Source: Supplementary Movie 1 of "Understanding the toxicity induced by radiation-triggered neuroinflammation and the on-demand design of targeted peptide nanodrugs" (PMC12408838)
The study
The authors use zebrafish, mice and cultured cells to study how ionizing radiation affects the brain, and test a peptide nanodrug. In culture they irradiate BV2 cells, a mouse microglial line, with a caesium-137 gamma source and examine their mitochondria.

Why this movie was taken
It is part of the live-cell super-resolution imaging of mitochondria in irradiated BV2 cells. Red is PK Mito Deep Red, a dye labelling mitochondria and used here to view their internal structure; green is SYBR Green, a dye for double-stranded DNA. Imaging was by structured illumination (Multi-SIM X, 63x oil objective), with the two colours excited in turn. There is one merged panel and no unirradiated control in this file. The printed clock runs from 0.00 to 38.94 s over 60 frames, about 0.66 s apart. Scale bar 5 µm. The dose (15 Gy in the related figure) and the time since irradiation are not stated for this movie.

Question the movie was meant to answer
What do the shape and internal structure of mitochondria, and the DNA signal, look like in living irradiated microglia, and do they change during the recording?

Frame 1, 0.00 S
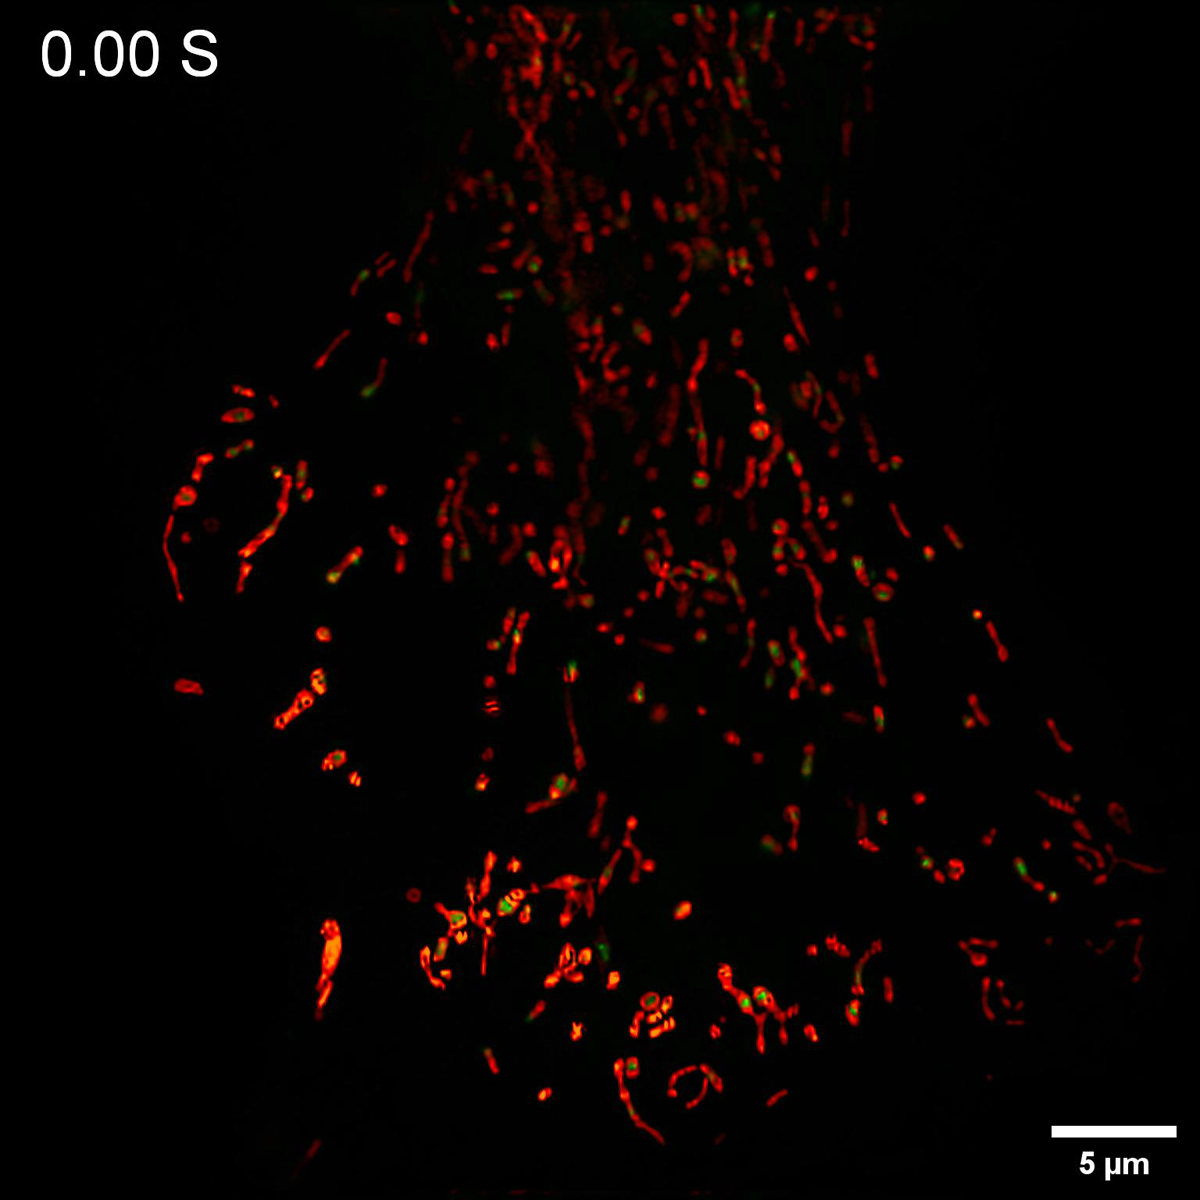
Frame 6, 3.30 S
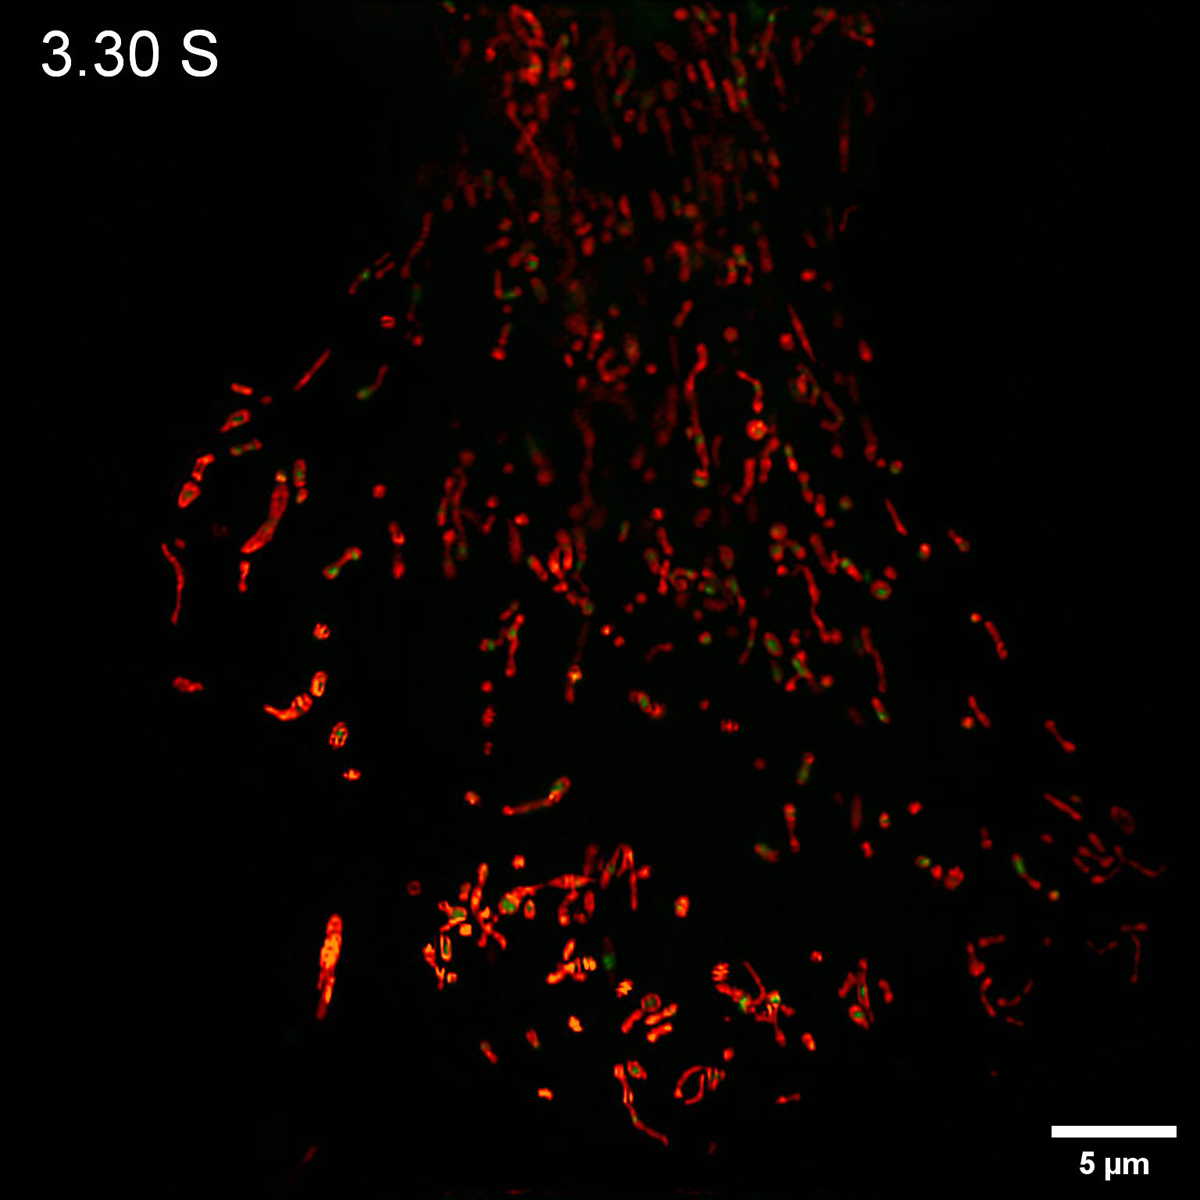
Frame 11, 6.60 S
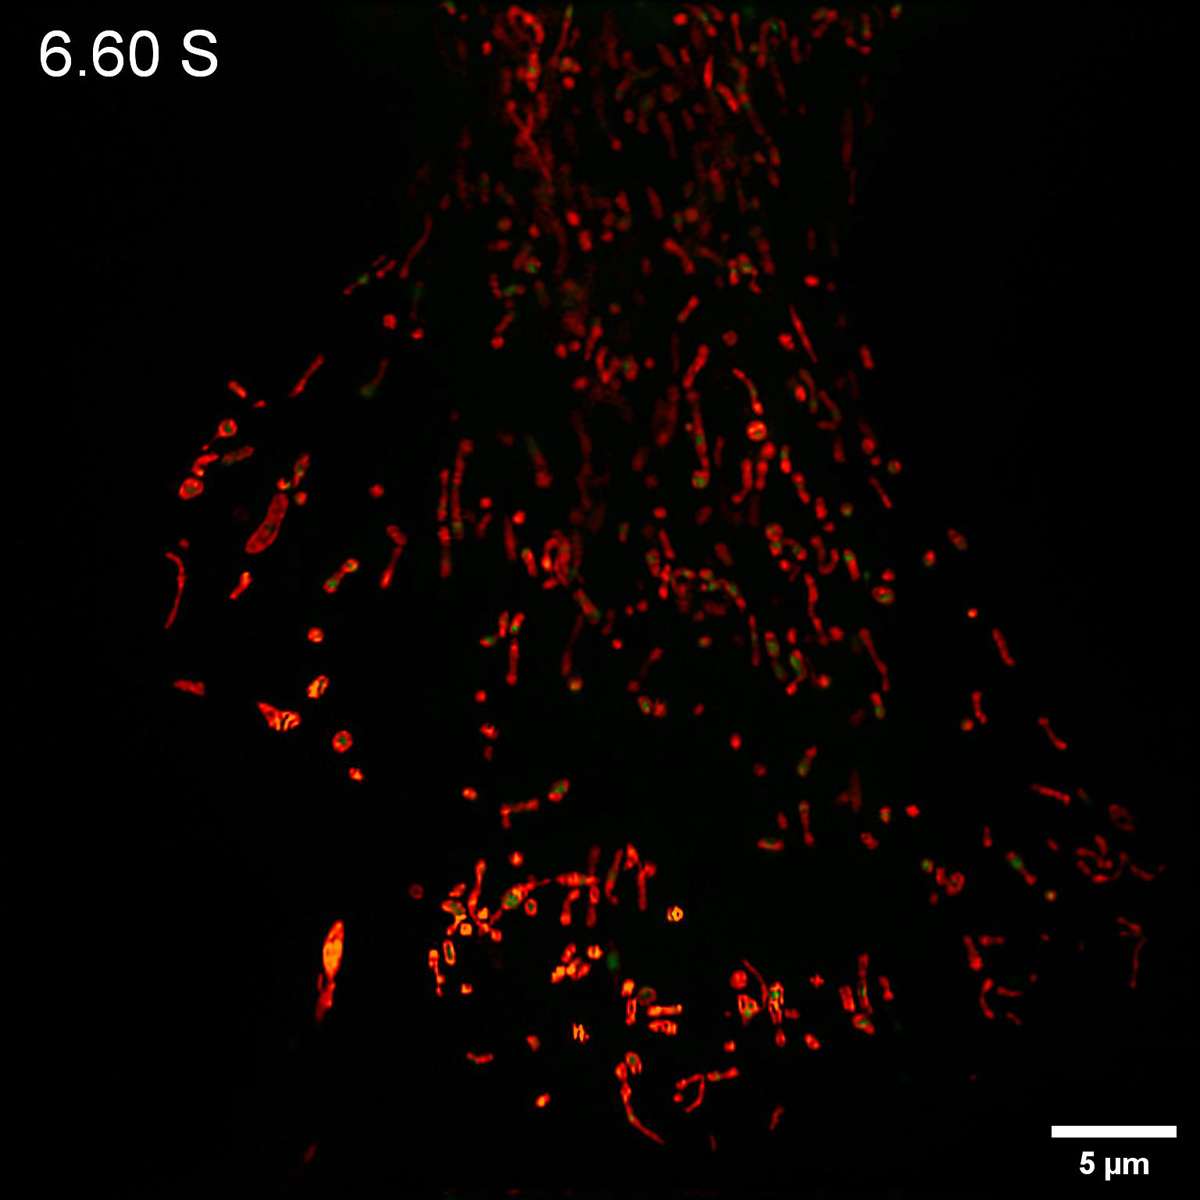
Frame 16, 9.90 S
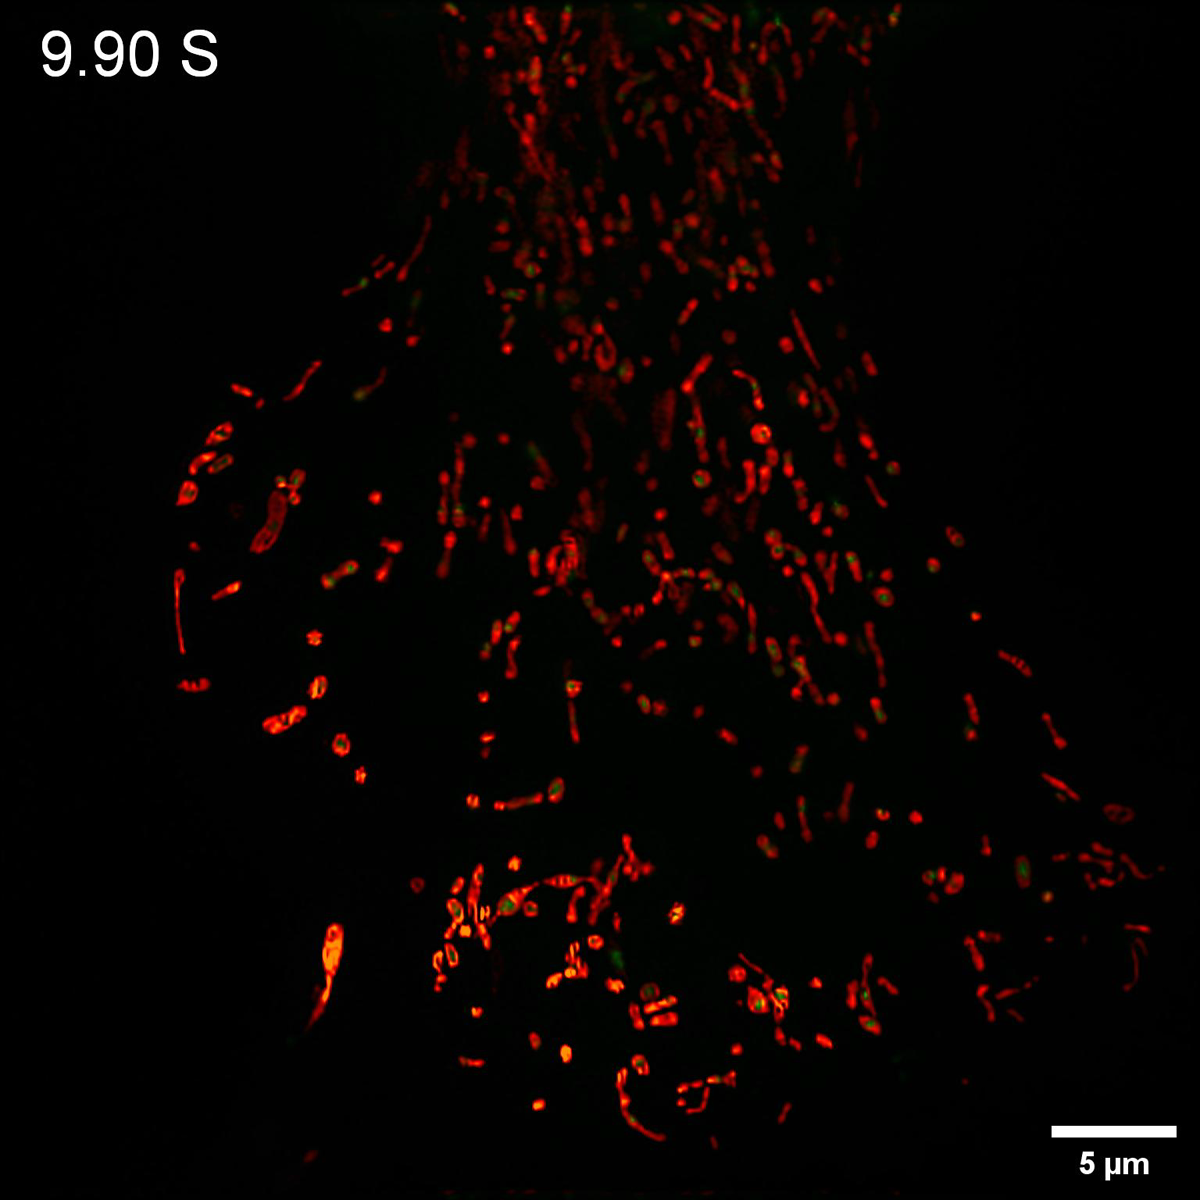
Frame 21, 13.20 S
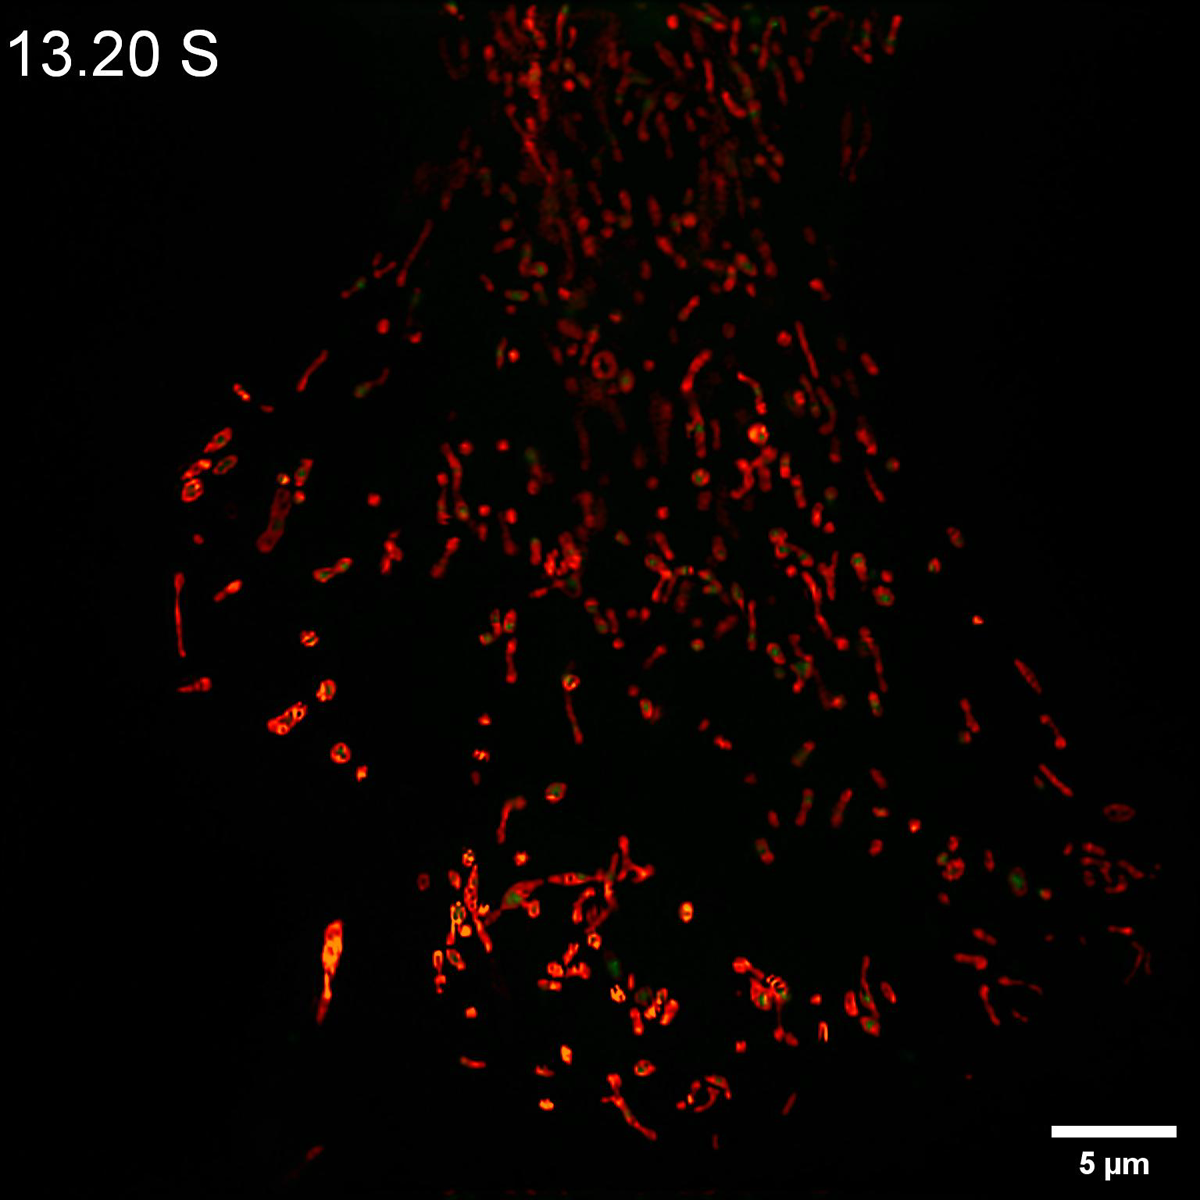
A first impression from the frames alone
The tail changes sides of the bead but is never seen to leave it, as if mechanically captive. Frames: a thread of about 3 µm lies alternately on the crowded-region side and the edge side of a nearly fixed bead, with exchanges at about 9, 16 and 26 s. At both extremes its near end stops at the bead (about frames 12 and 22, and from frame 43 to the end), and it then rests there for more than 10 s. Inference: a free rod sliding past an unrelated round mitochondrion should sometimes overshoot and leave. Excursions bounded on both sides instead favour a physical link, such as a tubule continuous with the bead, a tether at each tip, or a bead that grips the rod. This weighs against the separate-rod reading preferred in the notes.

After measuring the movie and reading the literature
Mitochondrial rod shuttles past a bead; leash unproven
In one irradiated microglia-like cell, one 3-micrometre rod-shaped mitochondrion slid back and forth past a nearly still round mitochondrion for 39 seconds without clearly leaving it, and whether anything physically holds the two together could not be decided from this recording.

This is one pair of mitochondria in one cell, and no test in these data can show or exclude a physical link between them. Microtubules, ER and matrix exchange were not imaged, and the movie lasts 39 s.

What is seen is clear. A rod of about 3 µm slides back and forth past a round mitochondrion. Its lower tip covers 4.0 µm while the bead wanders 1.2 µm, and in many frames one tip shows on each side. That fits a separate rod better than a tail growing from the bead. A DNA-dye spot travels broadly with the lower tip, but its distance from the tip varies from 6 to 27 px, so it is weak support.

The first reader's details need correction. Only the final stop, 11 s, is long; the crowded-side stop lasts about 4 s, frame 22 turns at once, and the rod also creeps for about 8 s in mid-pass. Near tips pass the bead's centre by up to one bead radius. The proposed gap test fails, because dark collars as deep as the apparent gaps surround the bead in mid-pass too.

Evidence on captivity is mixed. Against a leash, the bead barely moves in the 14 fastest rod steps, 0.8 px for 15.6 px, and in the final stop their steps are uncorrelated. Of two rod-and-round-body pairs followed in this movie, one separates: a 3.4 µm rod slides 2.3 µm away, although its contact is seen in a single frame. In Movie S2 one short rod turns beside another mitochondrion and moves 4.5 µm away.

For a contact, bead and rod tip go down together by about 20 px in frames 10-12, while the image and a second bead stay still. A neighbour above also moved, and pushing would look the same. Step shuffling keeps the rod within 0.4 µm of its observed limits in 2-30% of trials, depending on the scheme, so the bounded path is at most mildly unusual for a track chosen by eye.

I favour a separate rod running both ways past a docked mitochondrion (about 0.6), with a slip-and-catch contact next (about 0.3). Motor and track are inferred. A continuous tubule or a steady grip fits poorly.

The source paper uses this movie for cristae only; Figs. 5 and 7 and the supplement show no motion. The nearest paper opened describes tails pulled from round bodies. What remains new is a single two-sided passage. Without an unirradiated movie, nothing ties it to radiation.

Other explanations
1. Slip-and-catch contact or loose tether between outer membranes (about 0.3). For: bead and tip move together in frames 10-12; both kinds of tip stop at the bead; the tip stays close for 11 s while changing side. Against: bead not carried in fast slides; in the final stop rod and bead steps are uncorrelated (-0.02, n = 19); long pause also at mid-pass. Not excluded. Tip pushing the bead mechanically would give the same frames 10-12.

2. Tubule continuous with the bead, or bead as a bulge on one tubule (about 0.06). For: body-and-tail mitochondria exist; the spot-to-tip distance varies. Against: tail on both sides at once with roughly kept length; tip beside the bead rather than on its axis in frames 8-9 and 43.

3. Bead grips the rod throughout (about 0.02): bead should be carried in fast slides; it is not.

4. Artefact (about 0.02): no repeated frames, no image shift. Reconstruction collars make the bead-rod junction unreadable.

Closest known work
Nearest opened: PMC10998583 (passages), round mitochondrial bodies with thin tails that extend, retract or detach under force. Same: bead-and-tail look, fast change on one side. Different: the tail extends from the body; here a rod with two tips passes the bead.

PMC7478960 (passages): KIF5B-driven thin tubules extend and retract and carry DNA spots. Different: tubule grows from a parent; no two-sided passage.

PMC3359327 (passages): fusion and fission sequences including kiss-and-run. Same: encounter and separation. Different: no sliding past a fixed partner.

PMC9626967 (review, passages): microtubule-based motility and transient fusion.

PMC2771091 and PMC6726396: not available, unread leads. PMC11318672: abstract opening only, mitochondria hitchhiking on ER.

Left as new: one example of two-sided passage of a rod past a bead with stops at the tips.

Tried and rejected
Gap at the tip as a test of separation: rejected. Two-ended automatic trace: fails where the upper half is dim (about 27-71 against 99-140), so length comes from good frames only. Lower-tip trace wrong at frames 1-2 in a check, corrected by eye for; frames 7-12 read by eye from a check. DNA spot as a fixed mark: too variable, 6-27 px. My earlier statement that the S2 rod reverses with no mitochondrion near its track was wrong: it turns beside another one's end. Automatic tracking of the left comparator body failed. A whole-movie count of all rod-bead pairs was not made. No unirradiated movie exists, so no link to radiation can be tested.

